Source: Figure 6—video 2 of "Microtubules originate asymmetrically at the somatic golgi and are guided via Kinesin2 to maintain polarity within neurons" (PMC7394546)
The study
The authors use dendritic arborisation (da) neurons of third-instar Drosophila larvae to ask where new microtubules arise in neurons and how their polarity is controlled.

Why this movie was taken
It is a temperature-shift assay, a way to perturb dynamic microtubules, on the cell body of one class I da neuron in a dissected larva. 221-Gal4 drives EB1-GFP (greyscale), which binds growing microtubule ends and can appear as moving "comets", and ManII-mCherry (magenta), a Golgi marker. Left panel: both channels merged. Right panel: the same with hand-tracked comets drawn on; green tracks start at Golgi stacks, purple ones elsewhere in the soma. A marks the axon, D the dendrites. Border colour gives temperature: red 20°C, blue 5°C. Single-plane widefield imaging every 3 s; the clock runs from -225 s to 132 s, with 0 the switch from 5°C back to 20°C; cooling lasts about 180 s. Temperature changes move the coverslip, so focus can shift. Scale bar 5 µm.

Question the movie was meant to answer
Where in the cell body do EB1-GFP comets start, and how do they behave as temperature changes?

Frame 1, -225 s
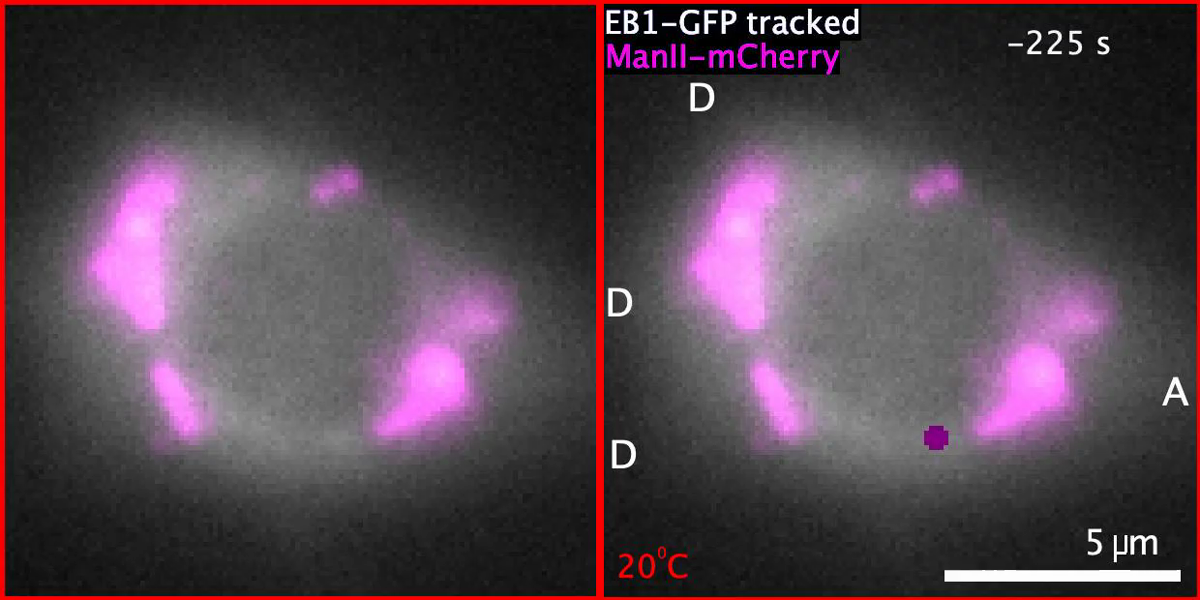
This class I sensory neuron keeps its Golgi as separate stacks scattered through the soma, as fly neurons generally do, rather than as one ribbon. ManII-mCherry marks several of them in the cytoplasm around a large, round nucleus, which shows as the smoother, slightly dimmer centre: large stacks on the dendrite side and on the axon side, plus smaller ones between. Microtubules fill the thin cytoplasmic shell and extend into axon and dendrites. Drosophila neurons of this kind are known not to rely on a centrosome for new microtubules, so they need other nucleation sites, and the Golgi is a candidate.

EB1-GFP binds the GTP-tubulin-rich cap of growing ends and falls off when growth stops, so comets report polymerisation, not the whole array. Cold favours tubulin disassembly; rewarming should make growth restart, exposing where new ends appear. A comet can also come from regrowth of a surviving microtubule, so a start point alone does not prove nucleation.

At 20°C the neuron is in its baseline state. Most EB1-GFP looks diffuse in the cytoplasm, a soluble pool blurred further by widefield haze. One comet is tracked, beginning beside the axon-side stack but scored as non-Golgi; without its marker I could not pick it out, and one frame cannot show growth.

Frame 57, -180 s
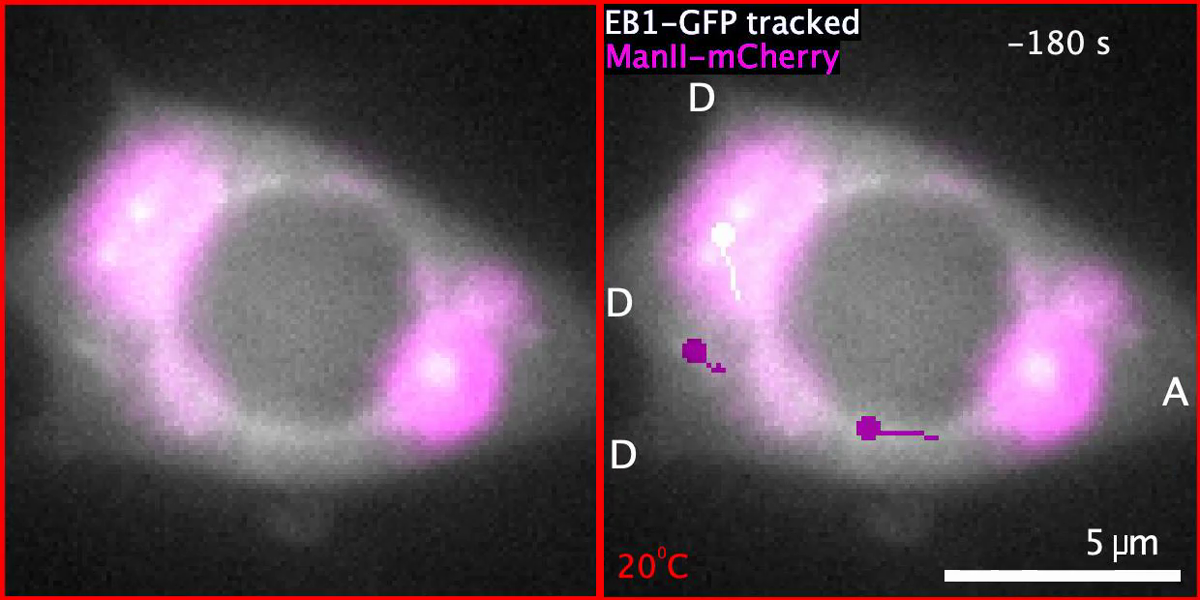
At 20°C the soma's microtubules keep starting, growing for some seconds and stopping, and most starts lie at the Golgi. Of eight tracks in this interval, five are scored as Golgi-derived and begin on or beside the dendrite-side stacks. The first heads toward a dendrite base, a second turns inward toward the nucleus, and a later one leaves the smaller stack outward. These stacks therefore seem to be associated with growth in several directions, rather than acting as a single aster. Several of the paths also show as moving points in EB1-GFP without the markers, so they are probably real growing ends.

Two non-Golgi comets are first tracked at the same spot beside the axon-side stack, 33 s apart, and run along the nucleus toward the dendrite side at 0.12–0.14 µm/s. That repeat could mean a local nucleation site, or regrowth of one microtubule after it shrank. A third non-Golgi end, beside the smaller dendrite-side stack, creeps outward at only about 0.07 µm/s.

The early tracks are gone by -195 s, before cooling and while focus was improving, so growth ended or the ends left the focal plane. The Golgi's sudden broadening at -180 s is most likely a focus shift, not swelling.

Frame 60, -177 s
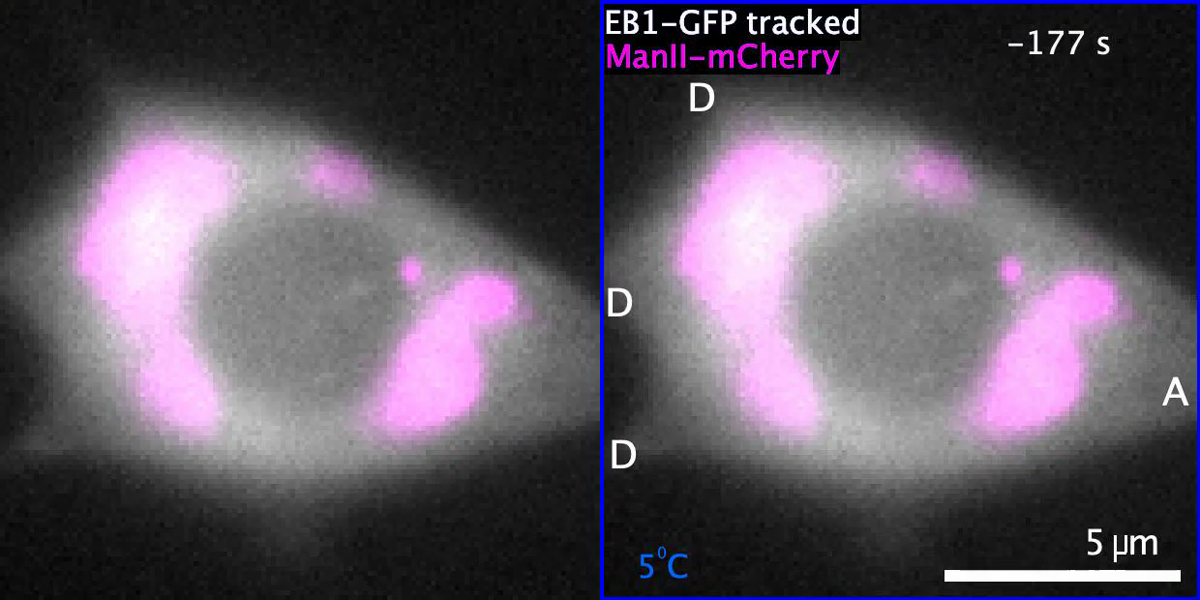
Cooling to 5°C has begun, and the neuron's cytoplasmic EB1-GFP now looks smooth, as expected if microtubule ends stop growing. The three comets tracked at -180 s, one on the dendrite-side Golgi and two elsewhere in the cytoplasm, have no tracks now. One small untracked EB1-GFP point, without ManII-mCherry, does show within the nuclear outline; it could be an end growing above or below the nucleus, so growth may not have stopped everywhere. Tubulin assembly is known to be driven largely by entropy, so cold weakens it. Once addition stalls, GTP hydrolysis uses up the cap within seconds and EB1 returns to the soluble pool.

The timing alone cannot prove this, because the focal plane jumped in the same 3 s: the Golgi stacks changed outline together, and a small stack beside the nucleus came into view. That is too fast and too widespread for Golgi remodelling. The two bright EB1-GFP points in the dendrite-side stack also blur to a glow, but they had held their places through the baseline, so they were fixed features and their loss is defocus. Comets may likewise have left focus, so the test is whether they stay absent. Even then, losing comets would show that growth had stopped, not that the microtubules had disassembled.

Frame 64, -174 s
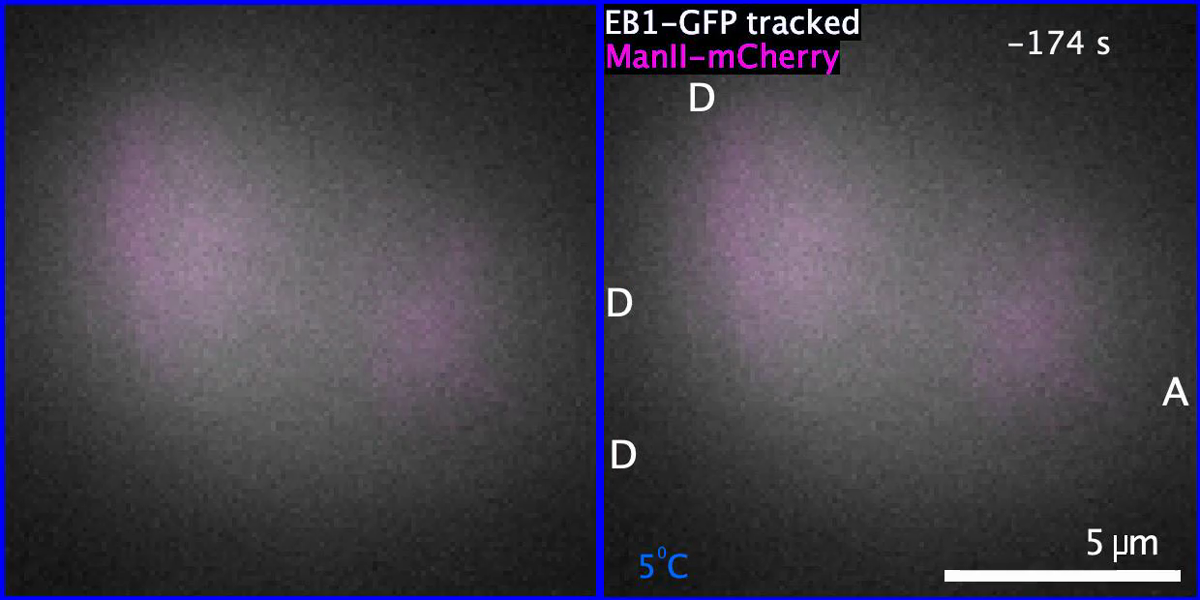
The neuron's microtubules cannot be read at this moment: the soma has dropped out of focus as the chamber cools, so the missing comets say nothing about whether growth has stopped. EB1-GFP and ManII-mCherry blur together in one 3 s step, and the nuclear edge and smaller Golgi stacks vanish with them. Golgi dispersal or cell damage would be unlikely to blur both markers and the whole cell outline at once. The two large Golgi stacks still show as hazes on the dendrite and axon sides, so they probably remain in place.

Underneath, the cold is probably slowing tubulin addition and shrinking GTP caps, but that is expected from other work, not shown here. This large focus jump so early in cooling also weakens my reading of the smooth EB1-GFP at -177 s as stalled growth; a refocused view in the cold is needed.

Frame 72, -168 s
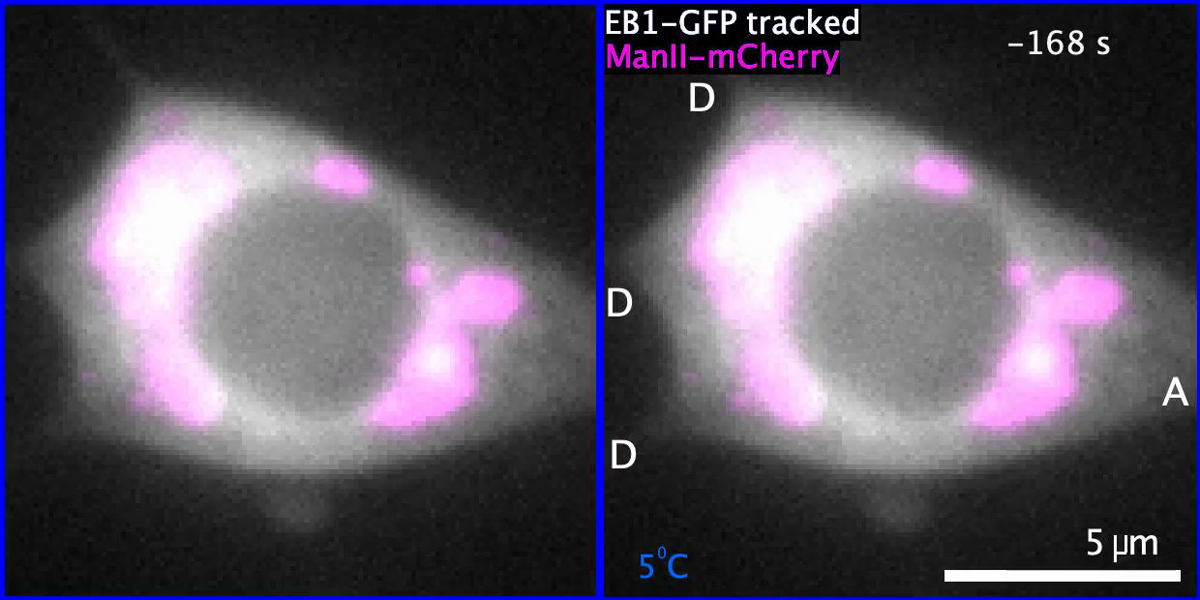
The neuron is back in focus about 12 s into the cold, and its cytoplasmic EB1-GFP is smooth, with no tracked comets and no distinct points outside the Golgi that I can make out. This is the view I wanted, and it restores some weight to the reading of stalled growth at -177 s. Cold probably slows tubulin addition, so hydrolysis uses up the GTP caps and EB1 joins the soluble pool filling the cytoplasm. One sharp frame cannot show that growth has stopped, and the focal plane may differ from baseline. Saturated signal over the dendrite-side Golgi could also hide comets there. A bright EB1-GFP point does sit inside the axon-side stack, at the place it held through the 20°C baseline, so it is more probably a fixed feature than a growing end.

The cell itself looks intact. The nucleus is sharply bounded, and the Golgi stacks remain in separate groups on the dendrite and axon sides, confirming that their earlier blurring was defocus. Their persistence does not show that microtubules survive, because Golgi dispersal after microtubule loss in mammalian cells takes many minutes.

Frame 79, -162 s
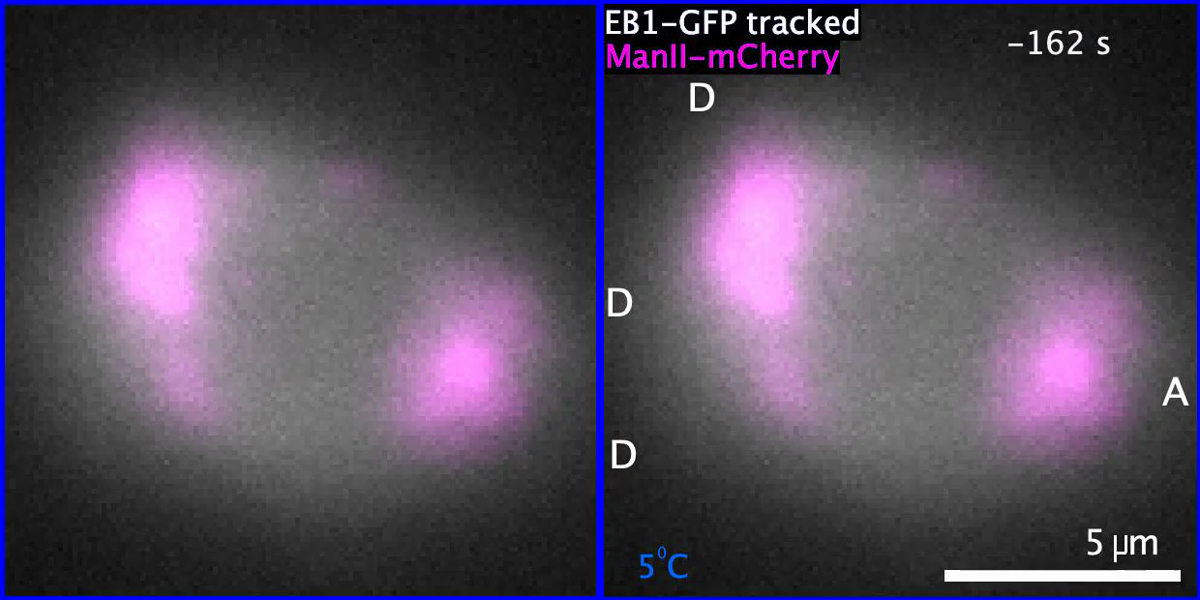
The neuron still shows no tracked EB1-GFP comets about 15 s into the cold, in a second usable view at -165 s, so growth has probably stalled or become too sparse to detect. The nucleus and separate Golgi stacks keep their arrangement in that view. By -162 s both markers blur together, so the soma has left focus again and its microtubules cannot be read.

The two bright EB1-GFP points in the dendrite-side Golgi are sharp again at -165 s, close to where they lay at 20°C, and the point in the axon-side stack has also kept its place. They outlast the baseline, the shift to cold and the loss of every tracked comet, so they are probably dense Golgi regions where both signals are high, or EB1-GFP held there, rather than growing ends. The case for stalled growth therefore rests on the missing moving comets, not on these points.

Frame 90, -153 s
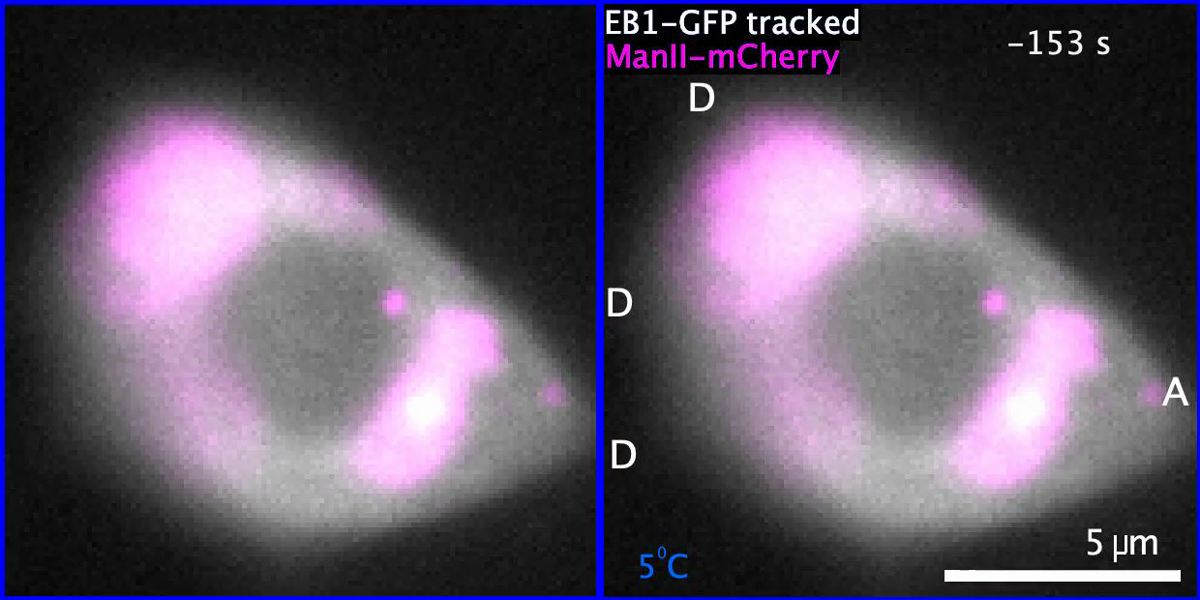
The neuron's growing ends remain undetected about 20 to 25 s into the cold: EB1-GFP stays smooth in the cytoplasm, with no tracked comet in the sharp view at -159 s or in the axon-side cytoplasm at -153 s. Cold-slowed tubulin addition and exhausted GTP caps remain the likely explanation, although surviving, non-growing microtubules would be equally invisible to EB1.

The bright point in the axon-side Golgi stack has kept roughly the same place within the stack since -168 s. A comet at the baseline 0.1 µm/s would have travelled about 1.5 µm, so this is more probably a dense Golgi region or held EB1-GFP than an end growing at baseline speed. The dendrite-side pair also persists to -156 s.

The Golgi is not remodelling. By -153 s the dendrite-side stacks blur while the axon-side stack stays sharp, small stacks appear by the nucleus and axon base, and the nuclear profile shrinks, as expected from a different, probably tilted, section. Comets on the dendrite side cannot be judged there.

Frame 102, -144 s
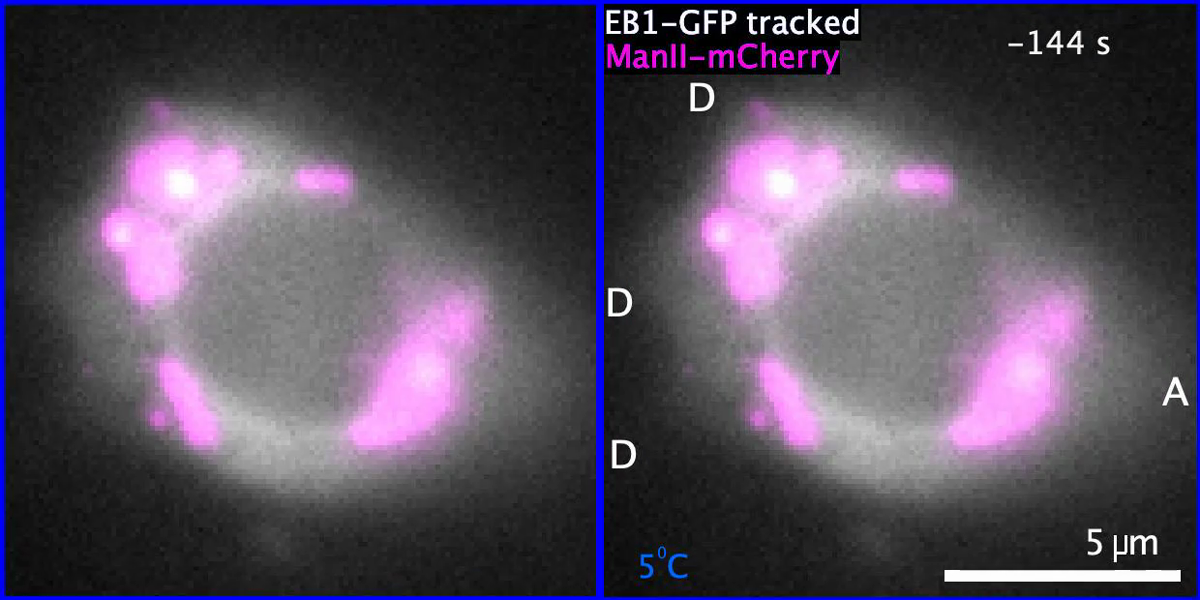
The neuron's growing ends still go undetected about 35 s into the cold, now on the dendrite side too, where I could not judge them at -153 s. As that side comes into focus by -144 s, its cytoplasm carries smooth EB1-GFP with no tracked comet, although this is where several Golgi-derived tracks began at 20°C. Tubulin addition has therefore probably stalled near these stacks as well, but short-lived or out-of-plane growth, or comets hidden under the bright Golgi signal, would be missed.

The dendrite-side Golgi resolves from one broad mass into several closely packed stacks while the axon-side stack blurs and the nuclear profile widens. This is a focal sweep across a tilted soma, not Golgi fragmentation. The bright points follow the same sweep: the axon-side point holds its place but dims as its stack defocuses, while two sharpen within dendrite-side stacks. That further favours dense Golgi or held EB1-GFP over growing ends.

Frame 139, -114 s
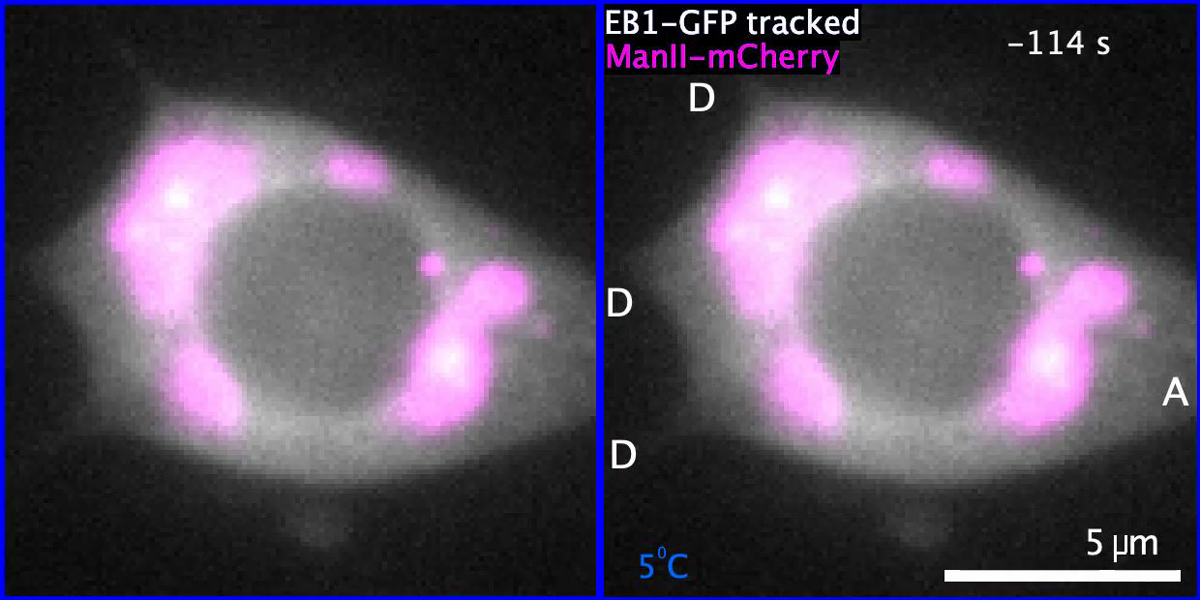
The neuron's microtubule growth still appears stalled about a minute into the cold. By -129 s the soma returns to a sharp section showing the nucleus, the dendrite bases and both large Golgi groups, yet I can make out no tracked comets there or in the usable views to -114 s. At 20°C, 45 s of imaging held eight tracks, so a chance gap is now less likely. Cytoplasmic EB1-GFP stays bright and smooth, so the cell has not run out of reporter; EB1 probably just lacks GTP-capped ends to bind. Non-growing microtubules may still be present.

The bright point in the axon-side Golgi blurs out by -135 s, then returns at about the same place within its stack. After more than 50 s, a comet at baseline speed would have travelled about 5 µm, so this is almost certainly a fixed feature. The dendrite-side stacks merge and separate repeatedly as focus shifts, so the Golgi's organisation appears to withstand the cold.

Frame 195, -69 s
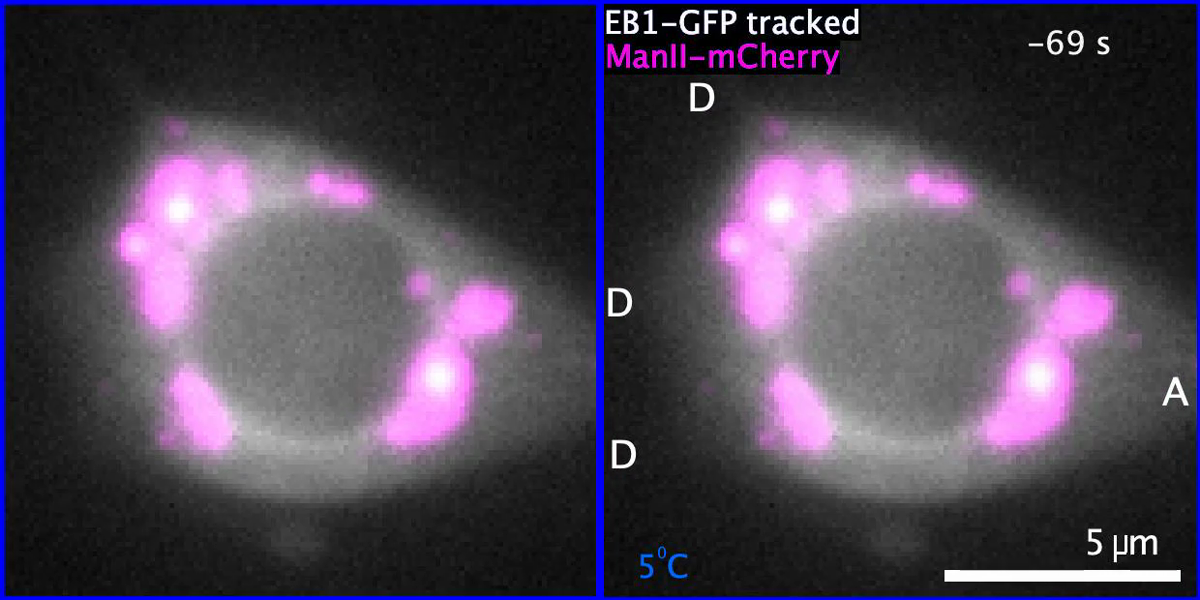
The neuron's microtubule growth still appears stalled nearly two minutes into the cold. The soma blurs around -108 to -99 s, then sharpens by -93 s, and I can make out no tracked comets from there to -69 s on either the dendrite or axon side. Cold-slowed tubulin addition probably leaves too few GTP-capped ends for EB1 to mark. There is also no sign of growth recovering during the cold, although short-lived comets could be missed. How much of the array has disassembled remains unknown, because EB1 does not report non-growing microtubules.

The Golgi stays organised as distinct stacks. By -69 s the whole soma has drifted by about 0.3–0.4 µm, and the bright point in the axon-side Golgi has moved with its stack and the nucleus rather than through the cytoplasm. That further supports a Golgi-bound feature, not a growing end. The stacks therefore remain in place as candidate start sites for regrowth on rewarming.

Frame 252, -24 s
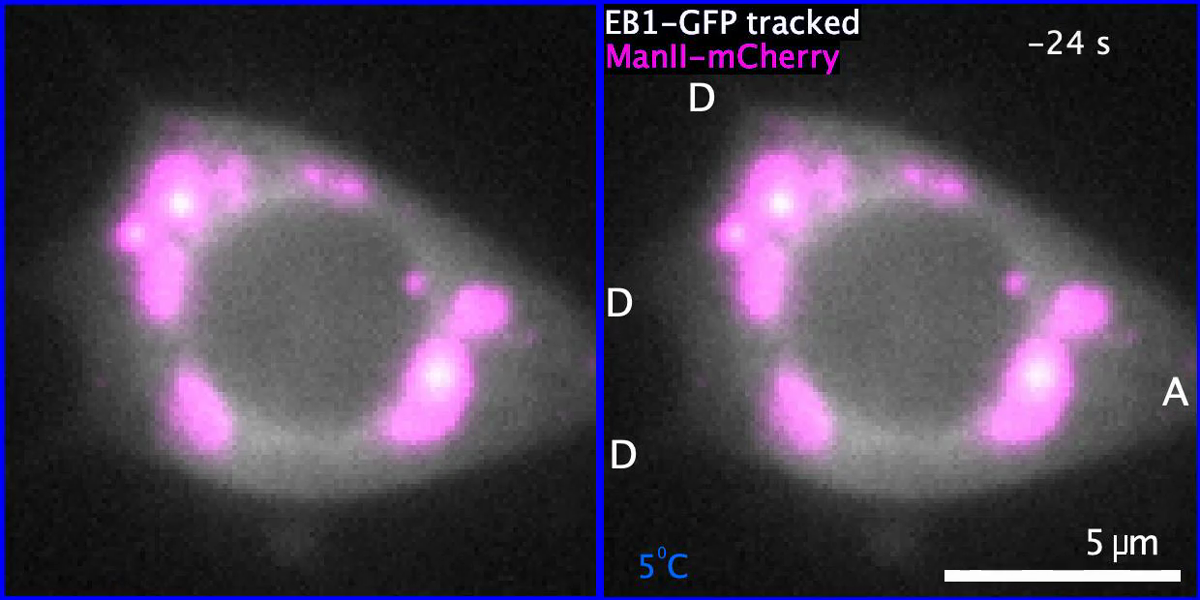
The neuron's microtubule growth still appears stalled about two and a half minutes into the cold, with no tracked EB1-GFP comet and only smooth cytoplasmic signal. From about -63 to -33 s, focus moves to another level of the soma: the small Golgi stack beside the nucleus is sharp and the dendrite bases show more clearly, while the large stacks blur. No comets are apparent there either, so growth simply continuing in a neighbouring plane is a less likely explanation, though faint ends could be lost in the haze.

By -24 s the section closely matches that at -69 s. The Golgi stacks and their bright points hold the same arrangement around the nucleus, so the cold has caused no visible Golgi dispersal. Cytoplasmic EB1-GFP also remains plentiful. The cell therefore probably enters rewarming with reporter available and its Golgi in place. Whether regrowth then starts from new nucleation or surviving microtubules is still open, because EB1 cannot show how much of the array remains.

